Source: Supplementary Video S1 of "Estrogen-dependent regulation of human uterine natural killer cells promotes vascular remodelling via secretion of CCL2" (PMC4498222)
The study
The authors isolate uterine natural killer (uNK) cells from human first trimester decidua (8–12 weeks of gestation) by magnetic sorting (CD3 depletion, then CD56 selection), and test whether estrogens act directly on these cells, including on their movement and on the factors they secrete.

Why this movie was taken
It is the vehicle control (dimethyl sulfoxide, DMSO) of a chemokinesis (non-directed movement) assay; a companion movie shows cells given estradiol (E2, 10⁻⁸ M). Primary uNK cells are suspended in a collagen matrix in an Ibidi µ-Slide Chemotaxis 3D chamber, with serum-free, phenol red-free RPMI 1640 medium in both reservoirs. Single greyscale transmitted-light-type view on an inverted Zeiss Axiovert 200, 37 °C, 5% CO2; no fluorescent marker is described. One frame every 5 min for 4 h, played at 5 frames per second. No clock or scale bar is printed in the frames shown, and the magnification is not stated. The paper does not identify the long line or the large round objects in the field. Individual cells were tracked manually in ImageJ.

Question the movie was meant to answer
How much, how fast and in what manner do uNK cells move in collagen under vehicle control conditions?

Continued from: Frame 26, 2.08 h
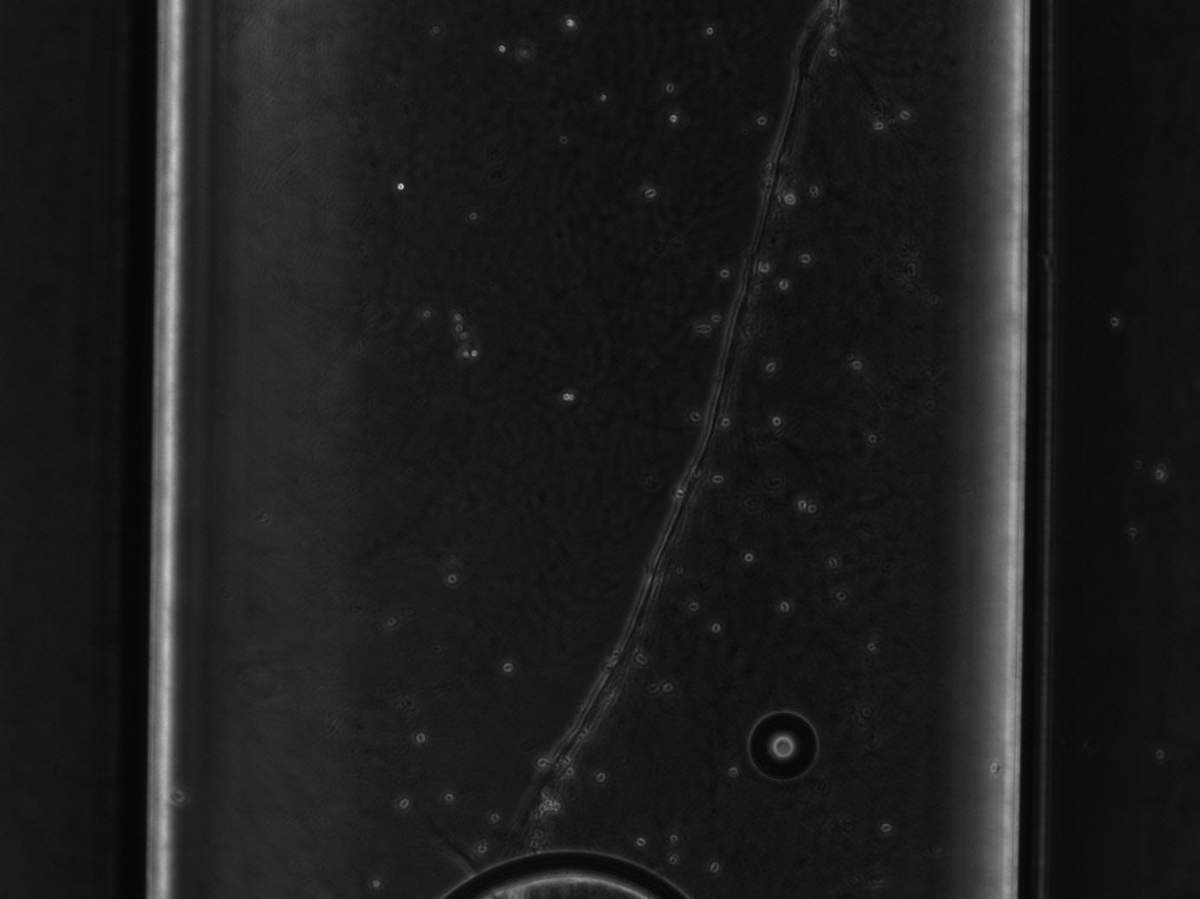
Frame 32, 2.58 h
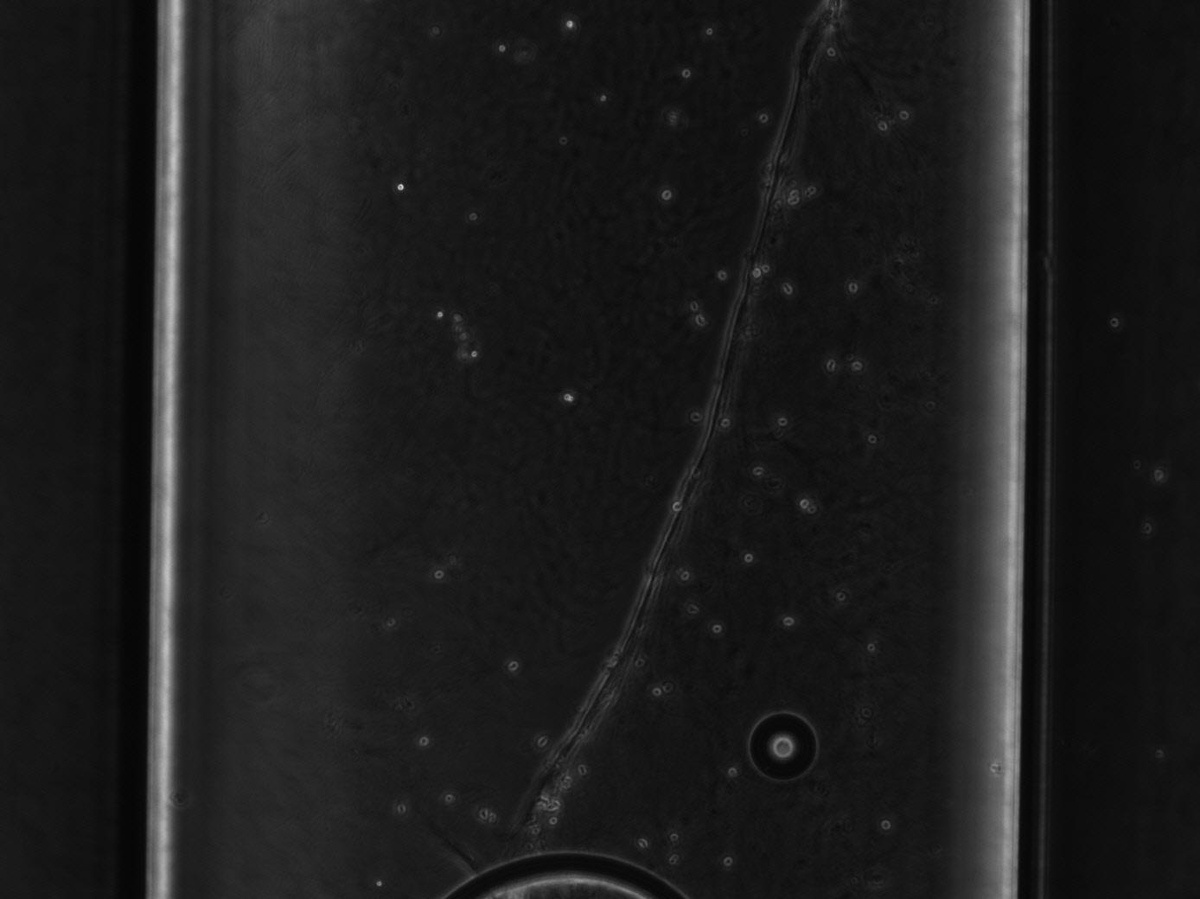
A few uNK cells now pair persistent runs with abrupt arrest, so front–rear polarity probably lasts tens of minutes in some cells and minutes in others. The cell that had looped above the small bubble now crosses the gel almost straight to the lower-mid track. It travels about 200 µm in half an hour (6–7 µm/min), passing neighbours without stopping. Another leaves mid-track by three to four diameters within five minutes, then holds still for the remaining 25, as if its actin-rich front had collapsed or met dense matrix.

Directions remain mixed: above these, two other cells move away from the track, one ending beside a near-stationary cell. Along the track's open-gel side, a round cell shifts around its irregular, granular neighbour. The mobile cell above the small bubble keeps swivelling around its fixed partner.

Some cells look as if they are dying. In the loose group, one small bright cell turns dim and broad around 2.25 h; in the uppermost gel, another loses its brightness from 2.42 h and spreads into an irregular mass. Compaction followed by such break-up fits apoptosis, though no viability marker is present and a change of depth can dim a cell. The group otherwise stays in place, and the cell beside it sharpens again.

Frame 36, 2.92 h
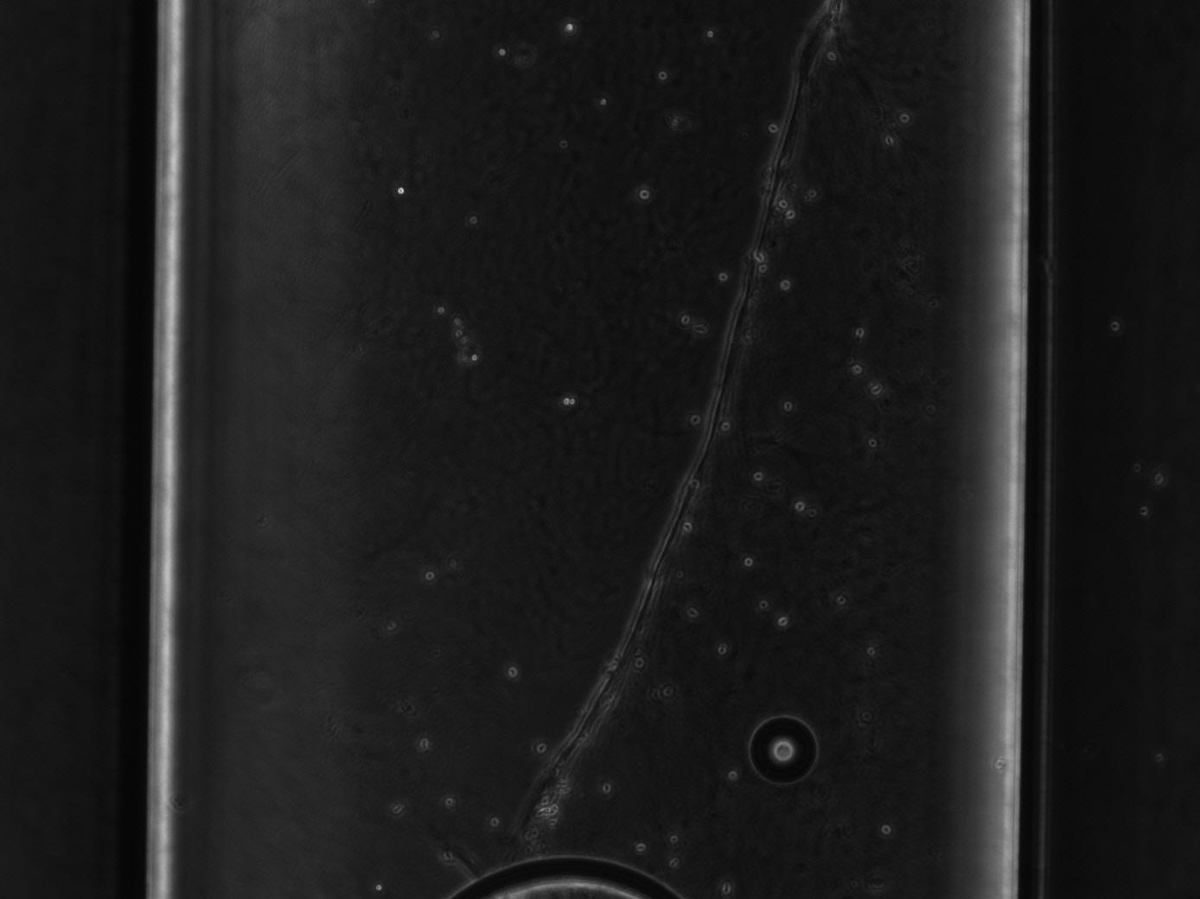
Two uNK cells now move around a near-stationary cell between the track and the nearer wall, so proximity neither arrests them nor firmly joins them. The neighbour that was beside it pauses for several minutes, then swings past to its other side, ending two to three diameters away. A third cell approaches from above, veers toward the wall, then turns back and settles about three diameters off. These turns could reflect a short-range secreted cue, but repeated re-forming of the actin-rich front and chance would look the same.

The cell that had just crossed to the lower-mid track doubles back, covering almost 100 µm into the gel toward the nearer wall in 20 minutes (about 5 µm/min), while two cells in the upper open gel shift about two diameters away from the track. A cell held on the track slides along it and reaches its nearer-wall side, perhaps passing at another depth, so the track is not an absolute barrier.

In the uppermost gel, the cell that broke its outline continues as a dim, irregular mass, probably a dying cell. Above the small bubble, the mobile partner briefly stretches away from its fixed companion and returns. The loose group remains in place.

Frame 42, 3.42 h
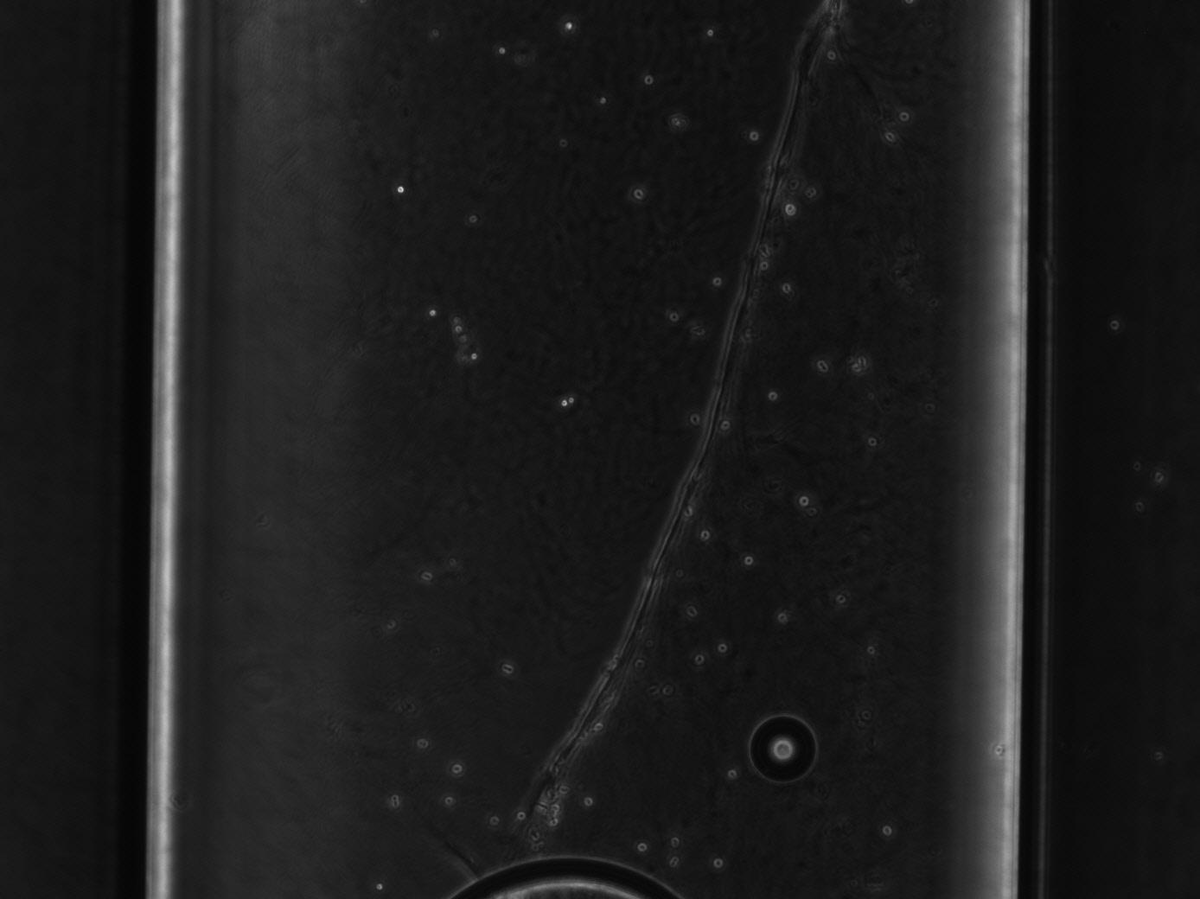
Several uNK cells now meet in small groups and part within minutes, so most contacts remain brief. Near the upper-middle of the nearer-wall side, one cell travels down to join two others. Soon afterwards one of the three crawls toward the track, leaving two touching. Just above the small bubble, a cell leaves its near-stationary neighbour, lies against another for about ten minutes, then they separate by about two diameters. Short-range adhesion or secreted cues could briefly hold them, but chance meetings would look similar.

Pausing and running alternate sharply. One cell holds for 15 minutes, covers almost 100 µm to the track's flank in ten (about 10 µm/min), then stops, probably as its actin-rich front forms and collapses. Near the upper track, another cell moves off into the open gel.

In the long-lived pair higher above the bubble, the mobile partner stops swivelling at about 3.17 h, rounds up and stays put beside its fixed companion, which is still there but fainter. Either its polarity has collapsed or the contact has become firm. Beyond the nearer wall, the cell that crossed it has settled three to four diameters from the stationary pair. The loose group is still fixed.

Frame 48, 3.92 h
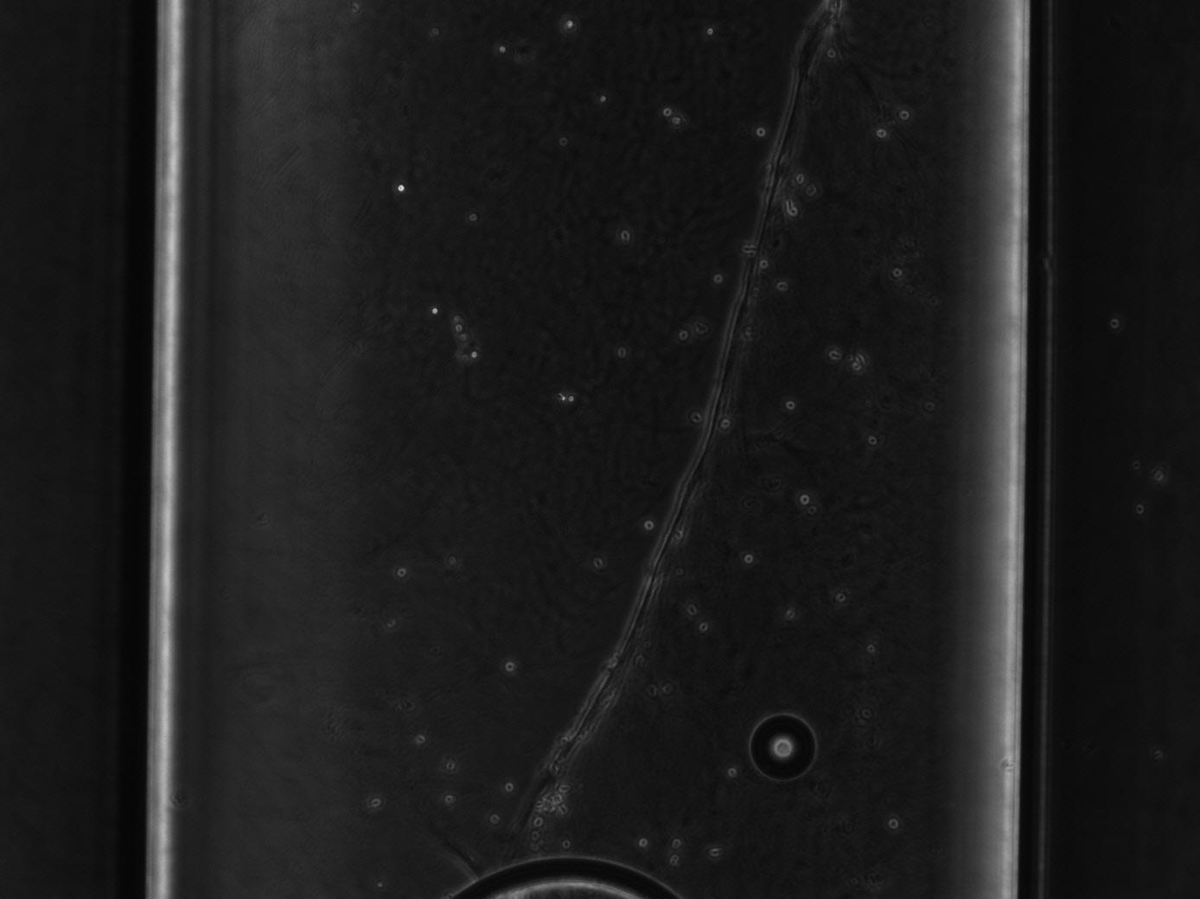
A fraction of the uNK cells still crawls actively after almost four hours in serum-free medium, so basal motility has not run down. At mid-track, a cell on the nearer-wall side reaches the track, and at 3.67 h two cells lie together on its open-gel edge. By the end, two cells lie in the open gel just beyond, one about five diameters out, and a third stays on the track, so at least one has probably crossed. Higher up, a cell that had sat on the nearer-wall flank beside a still companion now stretches across the track. These passages probably reflect soft-bodied squeezing or a route at another depth, supporting a leaky obstacle rather than a barrier.

Contacts vary as before. In the uppermost gel, one cell crawls about three to four diameters to the irregular, probably dying cell and stays beside it for the last ten minutes. The three cells on the upper-middle nearer-wall side jostle within about three diameters throughout. By contrast, a cell appearing beside another pair, from depth or after a dash up the track, moves off about seven diameters within ten minutes.

In the stationary pair of the open gel, one cell turns ragged from 3.75 h, again as if dying. The loose group never disperses; its shrunken cells may be dead or dying.

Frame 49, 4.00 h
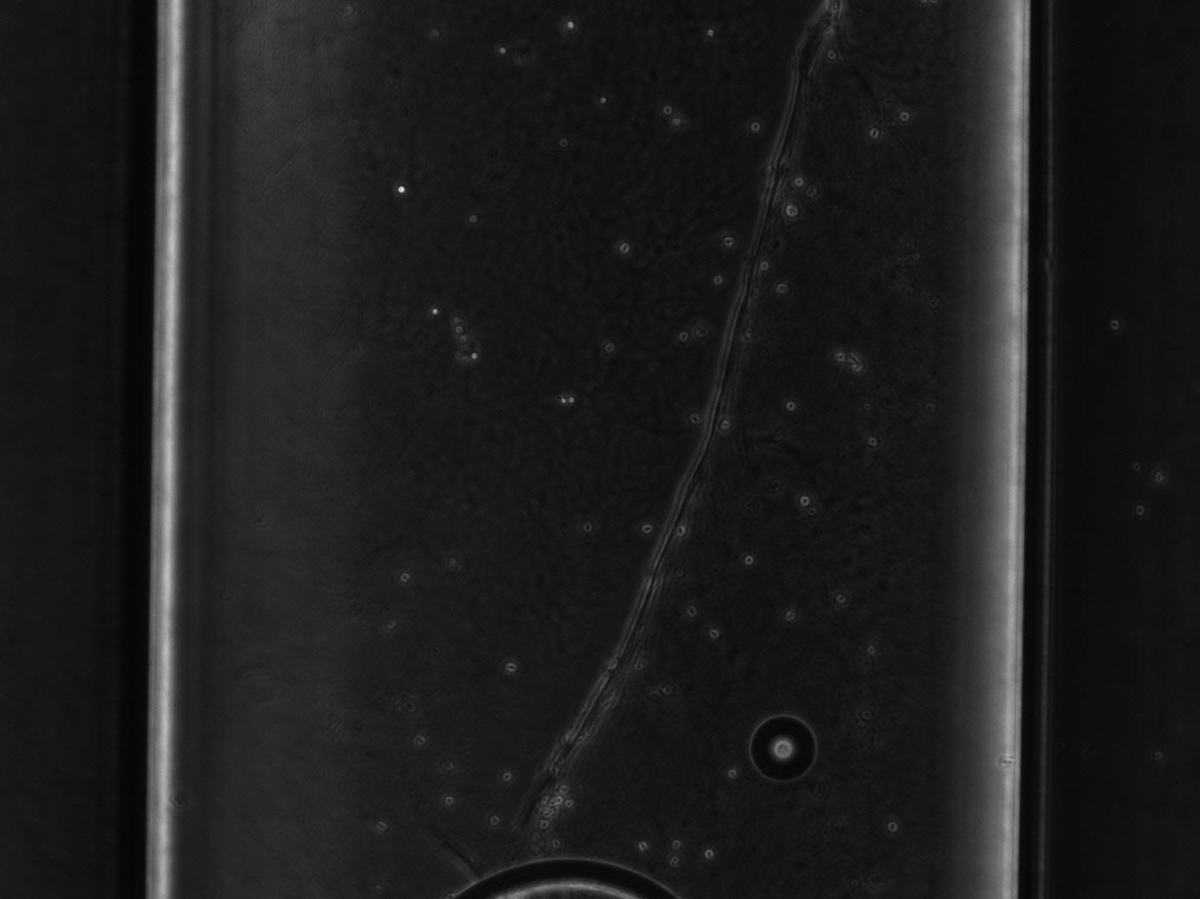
Some uNK cells are still changing shape and direction as the four hours end. The cell that straddled the upper track has let go and now sits, more rounded, about two diameters into the open gel. It had been on the nearer-wall flank and is no longer there, so this is the clearest crossing in the movie: the cell stretches, passes and rounds up within about ten minutes, though whether it went through the track or past it at another depth is not visible. Just above, an elongated cell beside the track rounds up almost in place, as expected if its actin-rich front retracts during a pause. In the open gel beyond mid-track, one cell climbs nearly four diameters in five minutes, roughly 9 µm/min, while another higher in the open gel shifts about one diameter the opposite way.

The three jostling cells on the nearer-wall side draw tighter, perhaps by adhesion, and a cell above them is lost from view, probably by moving in depth. The loose group stays put. Basal motility without estradiol is therefore intermittent, uneven and without shared direction.

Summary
Isolated uNK cells crawl through collagen probably by amoeboid migration: actin pushes the front, myosin II squeezes the rear, and the soft cell slips between fibres. The molecules are inferred; the movie shows only cell shape and position. At 0.00 h most cells are rounded, but by 0.08 h several crawl in different directions. By 0.58 h cells alternate pauses, runs and reversals. Persistent runs separate neighbours by 1.08 h; by 1.58 h one cell sustains almost 10 µm/min and another crosses the chamber wall. Around 2.08 h a looping cell travels far but gains little distance, then crosses the gel and doubles back (2.58 to 2.92 h). Some cells sharpen or blur almost in place, probably moving in depth. Cells meet, circle and usually part, and a crossing at 3.83 to 4.00 h shows the long track is a leaky obstacle. Several stationary cells compact and a few then break up, as if dying. Motility continues to 4.00 h, so a fraction of the cells keeps its crawling machinery active for four hours in serum-free medium under DMSO.

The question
The movie answers partly. Movement is uneven: about half of the cells that could be followed range more than 25 µm, while others stay almost fixed from 0.00 to 4.00 h. No scale is printed, but the chamber's 1 mm width (PMC6136702) sets it. Displaced cells average about 1.5–1.8 µm/min in every hour, clear runs are 3–7 µm/min and bursts reach 9–10 µm/min (1.58, 3.42 and 4.00 h). In other work NK cells in collagen averaged 0.3–9.4 µm/min and also alternated arrest and movement (PMC6650390). The manner is intermittent: straight runs (2.58 h), pauses (3.42 h) and loops (2.08 h). The average velocity is close to zero in all directions, so no drift is shared. Five-minute steps hide turns, depth movement is lost and some identities are uncertain, so these values are approximate and probably low. This control alone says nothing about estradiol's effect.

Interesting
1. Some stationary cells in the open gel shrink and brighten, from about 10 to 7 µm across, while others on the nearer-wall side keep their size, so this is not a focus drift. One lone cell is compact by 0.58 h and stays so to 4.00 h; others turn dim, broad or ragged (about 2.25 h in the loose group, 2.42 to 2.75 h in the uppermost gel, 3.75 h in the stationary pair). This fits death by apoptosis, perhaps from lack of survival cytokines such as IL-15. Confidence is moderate. Test with annexin V and a viability dye, with and without IL-15.

2. Above the small bubble, one cell swivels around an immobile partner for about three hours, then rounds up beside it, while other contacts last minutes. This could reflect adhesion, shared confinement or a lasting contact with a dead cell. Closeness is fairly certain, the cause is not. Test with 3D imaging, LFA-1 blockade and a viability dye.

3. More cells range widely between the track and nearer wall (nearly 60% of those followed) than in the open gel (roughly 35–45%), where most compacted cells lie. Gel structure, local cell density or subset and viability differences could explain it. Confidence is moderate for the difference, low for the cause. Test with collagen reflection imaging, repeat chambers and subset markers such as CD49a and CD39.

